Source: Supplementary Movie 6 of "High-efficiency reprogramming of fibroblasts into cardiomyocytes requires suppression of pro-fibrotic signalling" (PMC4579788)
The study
The authors try to convert mouse fibroblasts directly into cardiomyocyte-like cells by forced expression of cardiac transcription factors, and test how pro-fibrotic signalling (TGF-β and ROCK pathways) affects the conversion.

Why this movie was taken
It belongs to the tests of a TGF-β pathway inhibitor. Mouse embryonic fibroblasts were infected with retroviruses carrying GATA4, Hand2, Mef2C and Tbx5 plus the microRNAs miR-1 and miR-133 (together called GHMT2m), and treated with A83-01, a small-molecule inhibitor of TGF-β signalling (0.5 µM elsewhere in the study). The culture is shown live at day 12. Single greyscale panel, transmitted light (it looks like phase contrast), with no fluorescent marker, so cell identity is not labelled. Filmed on an inverted microscope with a CCD camera at 25 °C. 85 frames; the frame interval, duration and scale are not given, and no clock or scale bar is visible in the frames supplied.

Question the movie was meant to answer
Do any cells in this treated culture show contractile activity at this stage and, if so, which parts of the field and with what timing?

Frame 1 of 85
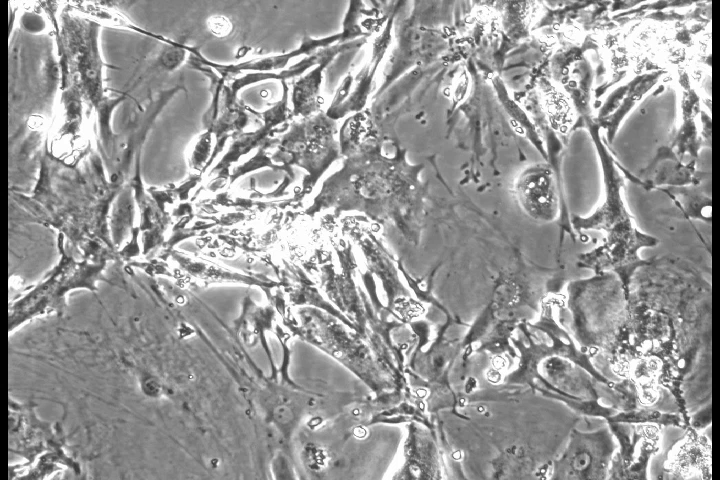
This culture is a population of mouse embryonic fibroblasts being pushed toward a heart-muscle fate. GATA4, Hand2, Mef2C and Tbx5 switch on cardiac genes, while miR-1 and miR-133 suppress competing programmes. A83-01 blocks the type I TGF-β receptor kinase, which should quiet the Smad signalling that sustains stress fibres, matrix production and a myofibroblast state. In a working cardiomyocyte, each action potential admits calcium, the sarcoplasmic reticulum releases more, and sarcomeres shorten, then relax as calcium is pumped back; gap junctions can spread the beat to neighbours. Spontaneous, repeated shortening would therefore be a demanding test of conversion.

At day 12 the population is mixed. Very broad, thin cells carrying long parallel fibres, probably actin stress fibres, still look fibroblast-like, whereas narrower, thicker, phase-dark cells converge into cords and piled-up clusters with bright halos. Their processes meet at several nodes, including one at the left where a granular, elongated cell joins the network, so pull from one cell could move others passively. Rounded, refractile bodies are probably dying cells or debris. Shape cannot identify the converted cells, and a single frame cannot show beating; the next frames must reveal whether any cell shortens and relaxes rhythmically, and whether neighbours do so together.

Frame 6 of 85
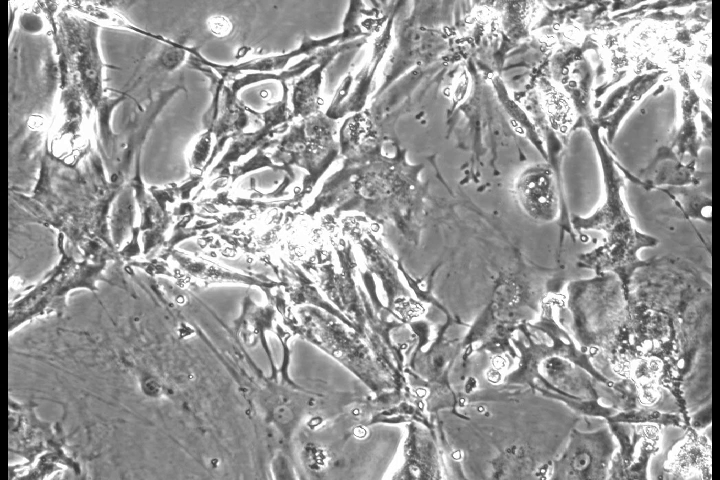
Much of the cell network contracts together by frame 6, after only a small local twitch in the central pile at frames 3–4. Between frames 5 and 6 the fan of narrow cells joining the left node to the pile is drawn toward the pile, and the pile's own strands shift. A thick granular cell linked to the network by a long thin cord moves the opposite way, outward. A spread, granule-laden group on the far side of the flat cells moves in the same frame.

Full onset within one frame is too abrupt for slow remodelling of stress fibres at the pace of the still cells around it. A wave of excitation with calcium-triggered sarcomere shortening is the likelier cause, although neither is seen. Opposed movements argue that the pile is not simply dragging the cord-linked cell, and the broad fibre-bearing cells stay still, so the stage has not jumped.

The granular cell at the left node shifts very little, probably tugged by the contracting fan beside it. One stroke does not make a rhythm, so relaxation and repetition are the next tests.

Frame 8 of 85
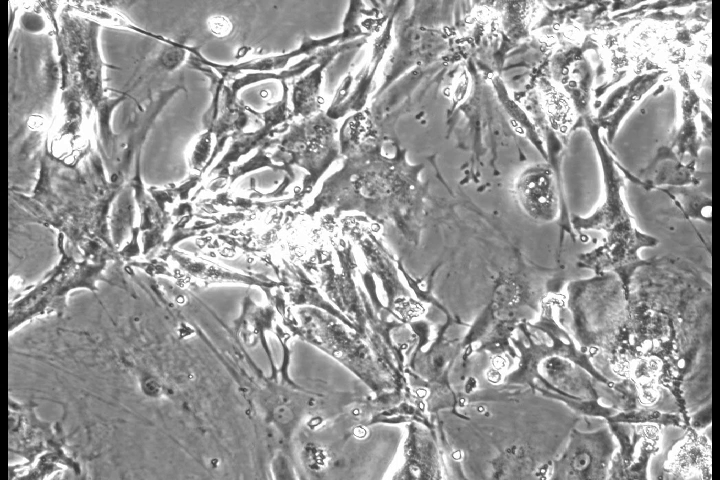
The contracting network relaxes between frames 6 and 8. The central pile has largely let go by frame 7, while the fan of narrow cells, the cord-linked granular cell and the far granule-laden group are still partly displaced. By frame 8 nearly all have moved back, leaving only a small residue in the fan. A rise within one frame and a return within two or three is what sarcomeres would do as calcium is released and then pumped away; a steady pull by stress fibres would not normally release so briskly.

The parts do not let go together. Cells in the pile may clear calcium faster, or the fan and cord-linked cell may contract later and recoil against a softer load; displacement alone cannot separate these. The broad fibre-bearing cells again do not move, which fits unconverted fibroblasts but does not identify them. The granular cell at the left node settles back by a very small amount as the fan beside it releases, so its movement still looks passive.

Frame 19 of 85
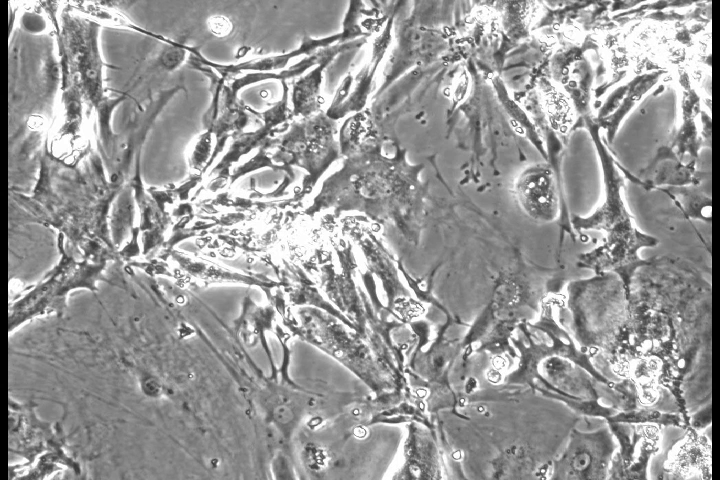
The vesicle-rich cell beside the central pile makes its own contraction while the main network rests. This broad cell lies between two cell-free gaps on the pile's upper flank. It begins to shift at about frames 11–12, is strongly drawn in and creased at frames 14–15, and is flat again by frame 17. A rise over about four frames followed by a quick return fits a calcium-driven twitch, probably of sarcomeres, slower to develop than the network stroke at frame 6. The spindle-shaped neighbour at its far end moves from about frames 9 to 12, so it may contract on its own or help to start the event.

A second dense pile, beyond the flat cells, also twitches at frames 12–13 and again at 16–17. The fan of narrow cells, the cord-linked cell and most of the central pile stay at rest throughout. The field therefore holds at least three separately timed active groups, presumably with different pacemaking sources, and excitation does not pass freely between them.

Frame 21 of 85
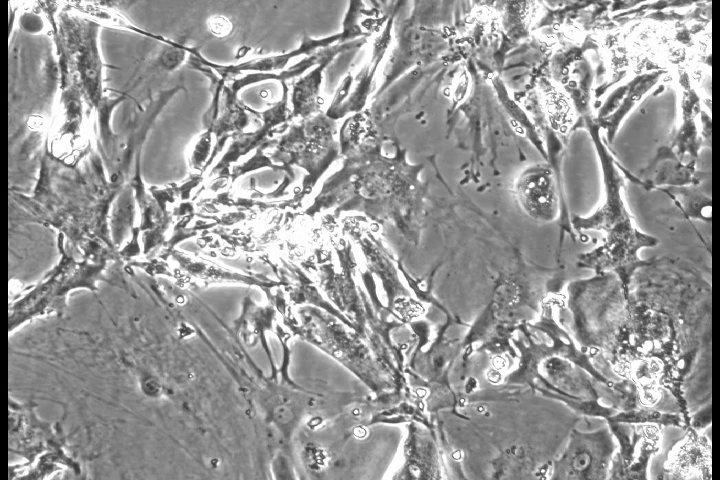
The network contracts together a second time, at frame 21. The central pile and the fan of narrow cells are pulled in as they were at frame 6, and the cord-linked cell again moves outward, away from the pile. The far granule-laden group, which had been shifting slowly the other way from about frame 18, reverses and makes a strong stroke in the same frame. Repetition in the same cells and the same directions makes a triggered contraction far more likely than slow, one-way actomyosin tension.

About 15 frames separate the two onsets. Cells that lie on either side of still, flat cells move within one frame of each other, so a signal probably reaches them all, most simply electrical current through gap junctions. Mechanical stimulation through shared attachments is not excluded, since pull between cells can also trigger calcium entry. The broad fibre-bearing cells remain still and the granular cell at the left node moves only slightly, at the edge of the contracting fan.

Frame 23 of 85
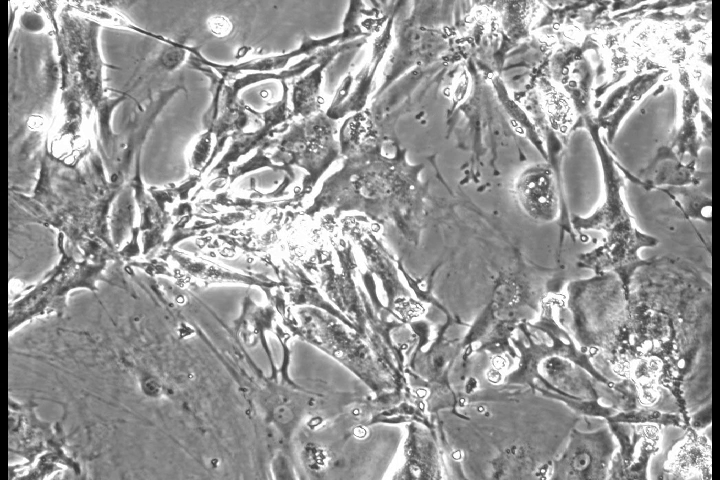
The network relaxes from its second shared stroke between frames 21 and 23. The pile has nearly returned by frame 22, while the fan of narrow cells, the cord-linked cell and the far group are still partly displaced. By frame 23 only a small residue remains in the fan and cord-linked cell. The same order of release followed the first stroke, so it appears to be a property of these cells or their attachments rather than chance. Removal of calcium and recoil of stretched neighbours would together explain the return.

The second dense pile, beyond the flat cells, contracts at frames 22–23, just as the main network lets go. Excitation could have reached it late across poorly coupled cells, or it could be following its own pacemaker, as it did when it fired alone at frames 12 and 16. The vesicle-rich cell, pulled a little toward the fan during the stroke, eases back without a contraction of its own. The broad fibre-bearing cells stay still.

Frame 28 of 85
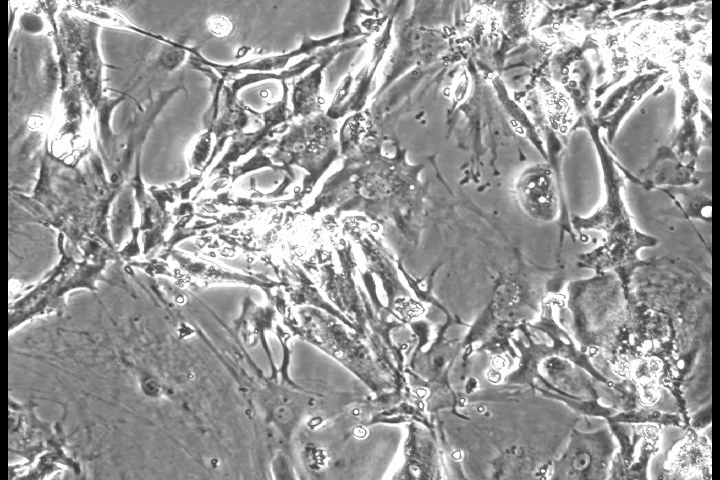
The network fires twice more in quick succession, starting at frames 24 and 28. In the first of these strokes the central pile moves first, at frame 24, the fan is already engaged, and the cord-linked cell reaches its full outward movement at frame 25. That order would suit excitation travelling from the pile, although faster contraction in the pile would look similar. The far granule-laden group responds weakly. Most cells are back near rest by frames 26–27, then pull again at frame 28, now with a firmer response in the far group and a twitch in the second dense pile.

Strokes three to four frames apart, after an interval of 15, show bursting rather than a steady beat. Unstable pacemaking, afterdepolarisations or spontaneous calcium release could each produce this, and none is visible here. The vesicle-rich cell is tugged along but does not crease as in its own twitch. The broad fibre-bearing cells stay still, and the left node cell again moves only slightly beside the fan.

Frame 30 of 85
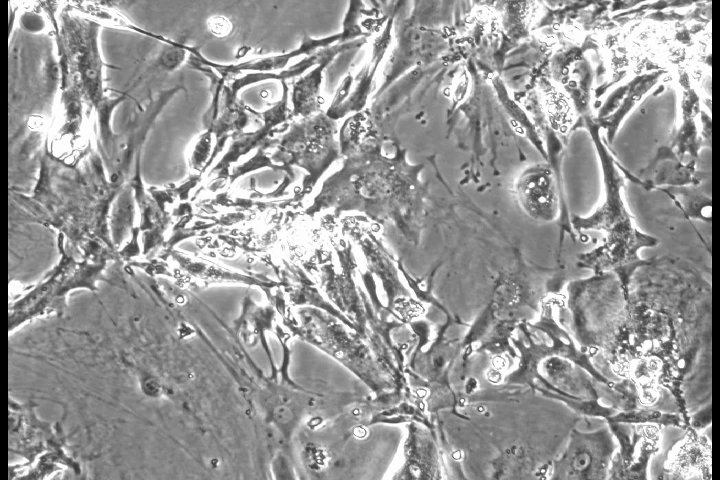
The network lets go of its fourth shared stroke between frames 28 and 30. The pile is essentially back by frame 29, the fan of narrow cells and the cord-linked cell remain partly displaced, and by frame 30 only a small residue is left. The second dense pile releases over the same frames. Fast onset and a return within about two frames again suit calcium-triggered shortening, followed by calcium removal and elastic recoil.

The strand of cells joining the fan to the vesicle-rich cell is still near its greatest displacement at frame 29, one frame after the fan, as it was after the second stroke. This lag would arise if the strand is activated last, or if it is pulled by neighbours through compliant contacts. The vesicle-rich cell returns passively with the strand and shows none of its own creasing. The flat and fibre-bearing cells remain still, so coordinated contraction involves only part of a mixed population.

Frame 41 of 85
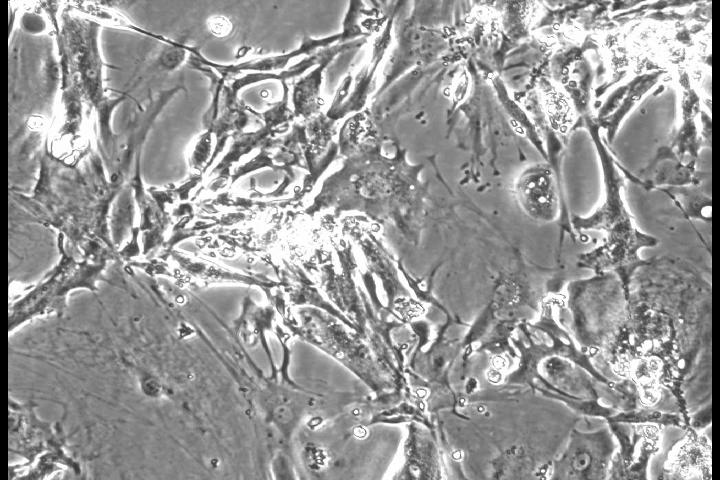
The vesicle-rich cell beside the central pile contracts again, on its own, after a quiet stretch in the main network. It begins to shorten at about frame 39 and is fully drawn in by frame 41: its vesicles bunch together and dark folds with bright edges cross its body. Bunching and folding fit a thin cell that shortens and thickens as sarcomeres pull, although sarcomeres are not seen. It makes the same movement as around frame 15, about 26 frames earlier, so this is a repeat.

Other groups keep separate time. The central pile makes a weak local twitch at frames 35–36, the second dense pile fires at 37–38, and the far granule-laden group shifts around frames 38–41. The cord-linked cell and most of the fan hold still. A twitch that starts in the pile can therefore fail to recruit the wider network, perhaps because coupling is weak or neighbouring cells are not ready to fire.

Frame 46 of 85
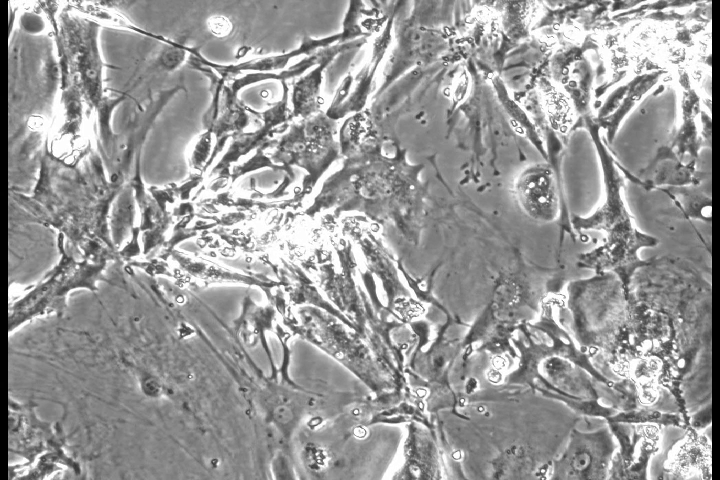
The vesicle-rich cell relaxes, and two frames later the main network contracts. The cell's folds begin to open at frame 42, are faint at 43 and are gone by 44, so its rise and fall each take about three frames. Calcium being pumped back into stores and out of the cell would let sarcomeres lengthen at such a pace. Its spindle-shaped neighbour is displaced most at frame 42, one frame after the peak, probably tugged through their contact.

At frame 46 the central pile and fan make another full shared stroke, their first since frame 28. Smaller cells on the far side respond in the same frame, while the cord-linked cell has only begun to move outward. The vesicle-rich cell is now pulled toward the fan, opposite to the direction of its own twitch, without folding as before. Its movement here is probably passive. The two groups touch but need not fire together; the vesicle-rich cell's twitch did not immediately set off the network.

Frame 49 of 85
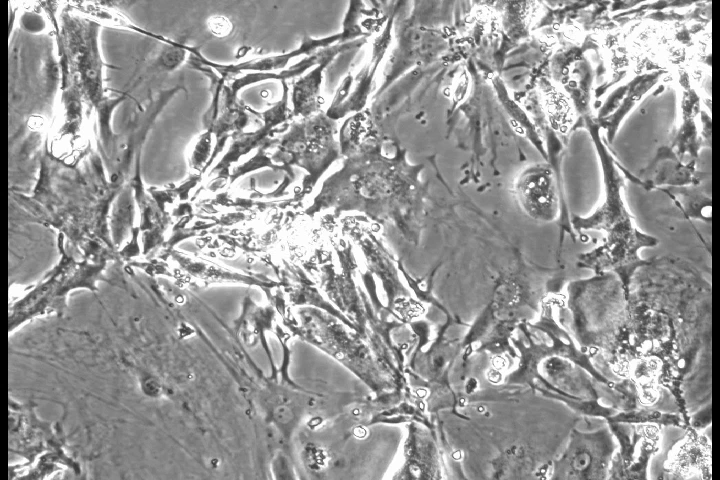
The shared stroke spreads to its full extent and then relaxes. At frame 47 the central pile is already largely released, but the cord-linked cell now reaches its greatest outward movement, and the strand between fan and vesicle-rich cell is also at its furthest. The second dense pile contracts at frames 47–48. By frame 49 the main network is quiet.

The pile therefore leads the cord-linked cell by about one frame, as it did at frames 24–25. A wave of excitation running out along the network would give this order, and so would a slower contraction in the cord-linked cell. Without a calcium or voltage signal these cannot be separated. The cord-linked cell's outward pull again argues that it shortens actively, or is pulled by cells outside the field, rather than being drawn in by the pile. The vesicle-rich cell shifts with its neighbours and returns with no twitch of its own, and the broad fibre-bearing cells do not move.

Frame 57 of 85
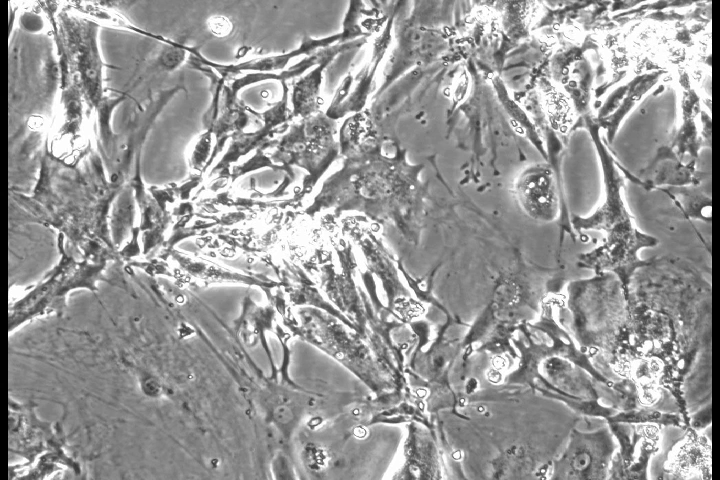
The network contracts twice between frames 49 and 57, and the two strokes start in different places. In the first, at frame 51, the central pile and fan move together and the cord-linked cell peaks one frame later. All are quiet by frame 54. In the second, the fan and cord-linked cell begin to pull at frame 56, the far granule-laden group joins strongly at 57, and the pile scarcely moves.

If order of movement reflects order of excitation, the first stroke probably starts near the pile and the second elsewhere, perhaps on the cord-linked side or outside the field. More than one cell may therefore be able to act as a pacemaker. The nearly still pile could have been bypassed, or it could still have been unresponsive after its own stroke five frames earlier; neither can be tested here. The second dense pile moves at frames 50–53 with timing of its own. The vesicle-rich cell is only tugged, and the broad fibre-bearing cells remain still.

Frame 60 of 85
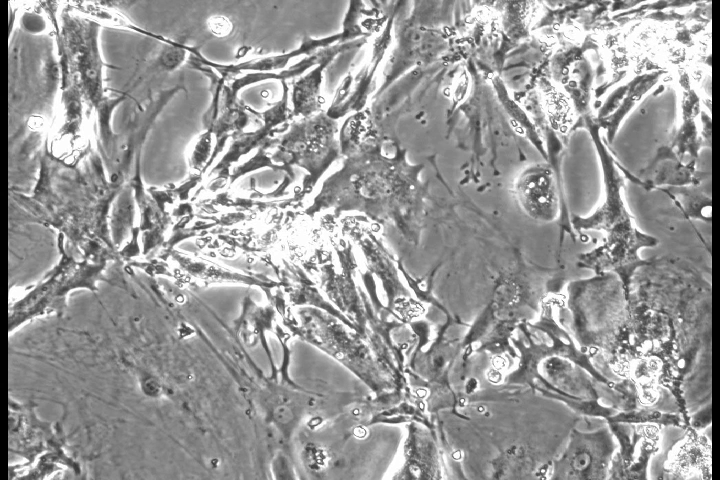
The network relaxes from the stroke at frame 57 and then rests. The cord-linked cell, the fan and the far granule-laden group have mostly returned by frame 58 and are quiet by frame 59. Calcium has probably been cleared from the cytoplasm, leaving sarcomeres free to lengthen and the stretched contacts to recoil. The central pile took little part in this stroke and stays quiet too.

The only continuing movement is small. The spindle-shaped cell at the far end of the vesicle-rich cell shifts between about frames 58 and 60, as it did around frame 9 after an earlier shared stroke. It may be contracting weakly and late, or settling after being pulled. The vesicle-rich cell itself stays spread and unfolded. The whole culture is not dormant at such moments: its separately timed groups are between events, and this short pause cannot tell how long the rest will last.

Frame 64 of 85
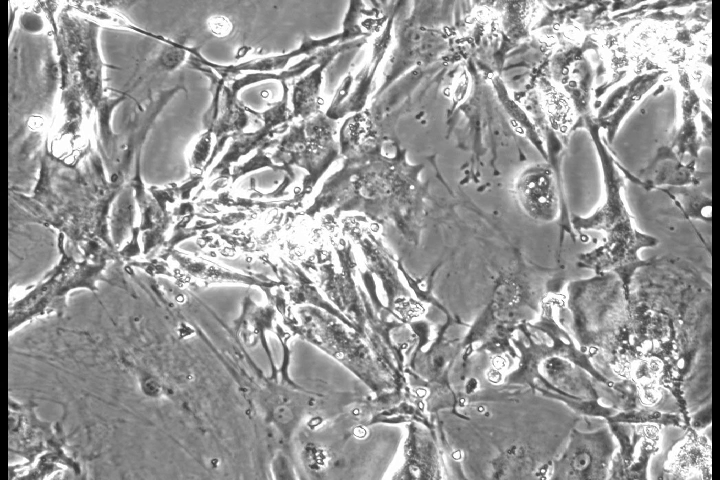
The main network fires again at frame 64, after about five quiet frames. The central pile and fan are drawn in together, the cord-linked cell pulls outward and the far granule-laden group contracts strongly, all between frames 63 and 64. The whole set responds as it did at frames 6 and 21, so the route linking these cells is intact even though the pile was largely spared at frame 57. Shared excitation through gap junctions is the simplest explanation, with mechanical triggering between attached cells as an alternative.

The vesicle-rich cell also changes shape, its cytoplasm shifting toward the fan and creasing slightly. This is the way it is displaced in every shared stroke, and differs from the inward folding of its own twitch around frames 15 and 41. It is therefore probably being pulled by its neighbours, though a weak active response cannot be excluded. The broad fibre-bearing cells do not move, and the left node cell shifts only slightly beside the fan.

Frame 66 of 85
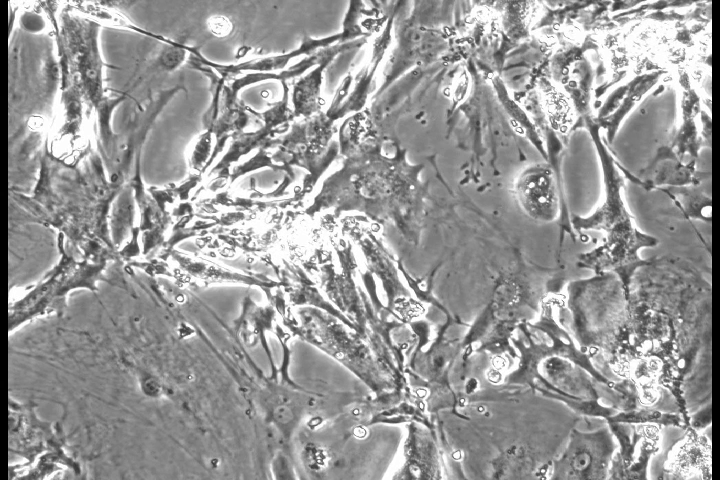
The network relaxes while the vesicle-rich cell begins a contraction of its own. The central pile has largely let go by frame 65; the fan, cord-linked cell and far granule-laden group are partly displaced then and nearly back by frame 66. Release over two frames after a one-frame onset repeats the earlier strokes and fits calcium removal with elastic recoil.

The vesicle-rich cell does not simply recoil with them. As the fan's pull fades, the cell starts at frames 65–66 to draw inward in the direction of its own earlier twitches, and the spindle-shaped cell at its far end shifts as well. Its contraction is about half developed by frame 66. The shared stroke may have helped to trigger it, by stretch or by late electrical spread, but earlier strokes were not followed by one, so it may equally be firing on its own clock. About 25 frames have passed since its twitch at frames 39–41.

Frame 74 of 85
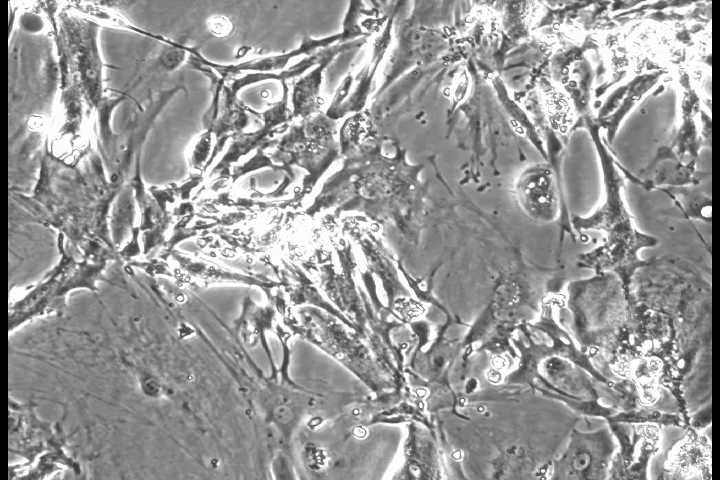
The vesicle-rich cell completes its twitch, and the main network contracts on either side of a short rest. The cell is most drawn in at frame 67, about 26 frames after its peak at frame 41, and is flat by frame 70. The network fires before it has relaxed: the central pile and fan pull at frame 68 and the cord-linked cell follows at 69. Two neighbouring groups can therefore be active at overlapping times without sharing one rhythm.

The second dense pile twitches at frames 67–68 and 71–72. The central pile makes a small local twitch at frame 72 that does not spread, then pile, fan, cord-linked cell and far granule-laden group contract together at frame 74. A local twitch also came shortly before the shared stroke at frame 6, but another at frames 35–36 was not followed so soon, so these need not be failed starts of the next beat. Spontaneous calcium release in one or a few cells could cause them. The broad fibre-bearing cells stay still.

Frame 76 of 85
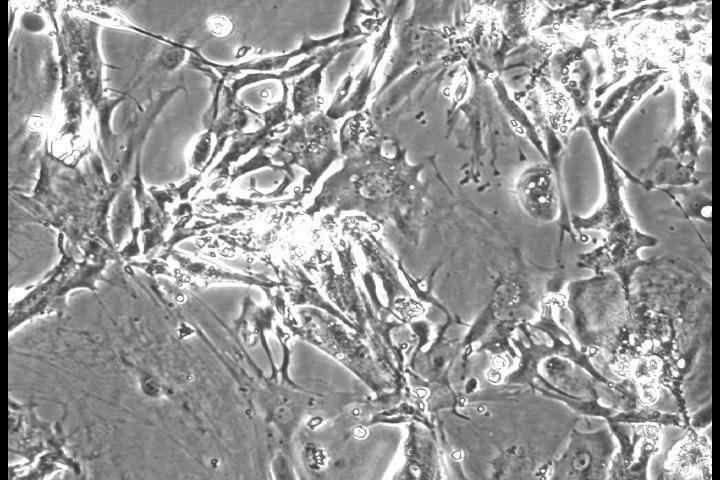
The network relaxes from the shared stroke at frame 74. The central pile has let go by frame 75, while the fan and cord-linked cell still hold part of their displacement and the far granule-laden group is at or near its peak. By frame 76 nearly all have returned, leaving a small residue in the fan and far group. The far group's later peak suggests that it is activated late or shortens more slowly than the pile.

The second dense pile moves strongly at frame 75, close behind the main network, and is subsiding at 76. It followed within about a frame of some earlier strokes but has also fired alone, so any coupling to the network seems intermittent. The vesicle-rich cell is eased back as its neighbours release and shows none of the folding of its own twitch. Calcium removal and recoil of attached cells would account for this quick settling, while the broad fibre-bearing cells stay still.

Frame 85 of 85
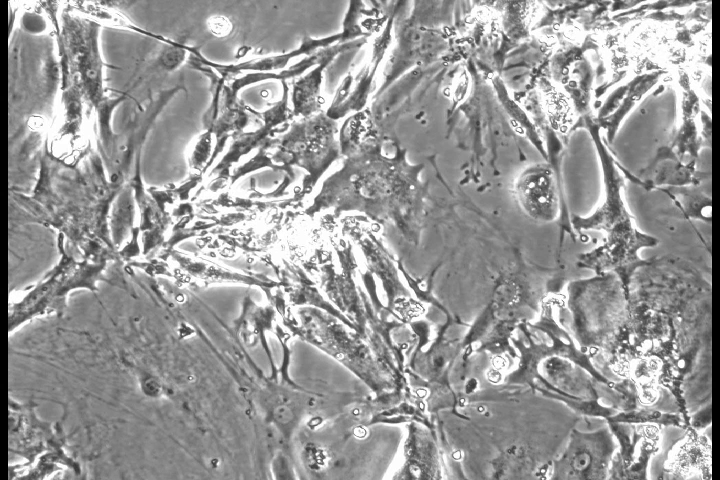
The vesicle-rich cell twitches alone once more while the main network stays silent to the end. It starts at frame 77, is sharply drawn in and folded at frames 78–79, and is flat by frame 82. Its spindle-shaped neighbour is pulled along at 79–80. Rise and fall each take only two or three frames, as calcium release and removal would allow. Its peaks at about frames 15, 41 and 67 were some 26 frames apart, but this one follows after only 12, so the cell's firing is not strictly periodic.

From frame 77 to 85 the fan, the central pile and the cord-linked cell make no shared stroke, which shows again that the vesicle-rich cell does not readily drive them. The far granule-laden group begins a small shift at frames 83–85 whose outcome is not seen.

The culture therefore contains a coordinated contractile network and other groups with separate timing, among broad fibre-bearing cells that never visibly move. Coupling is probably electrical in part, but markers would be needed to show cardiac identity and an untreated comparison to show any effect of A83-01.

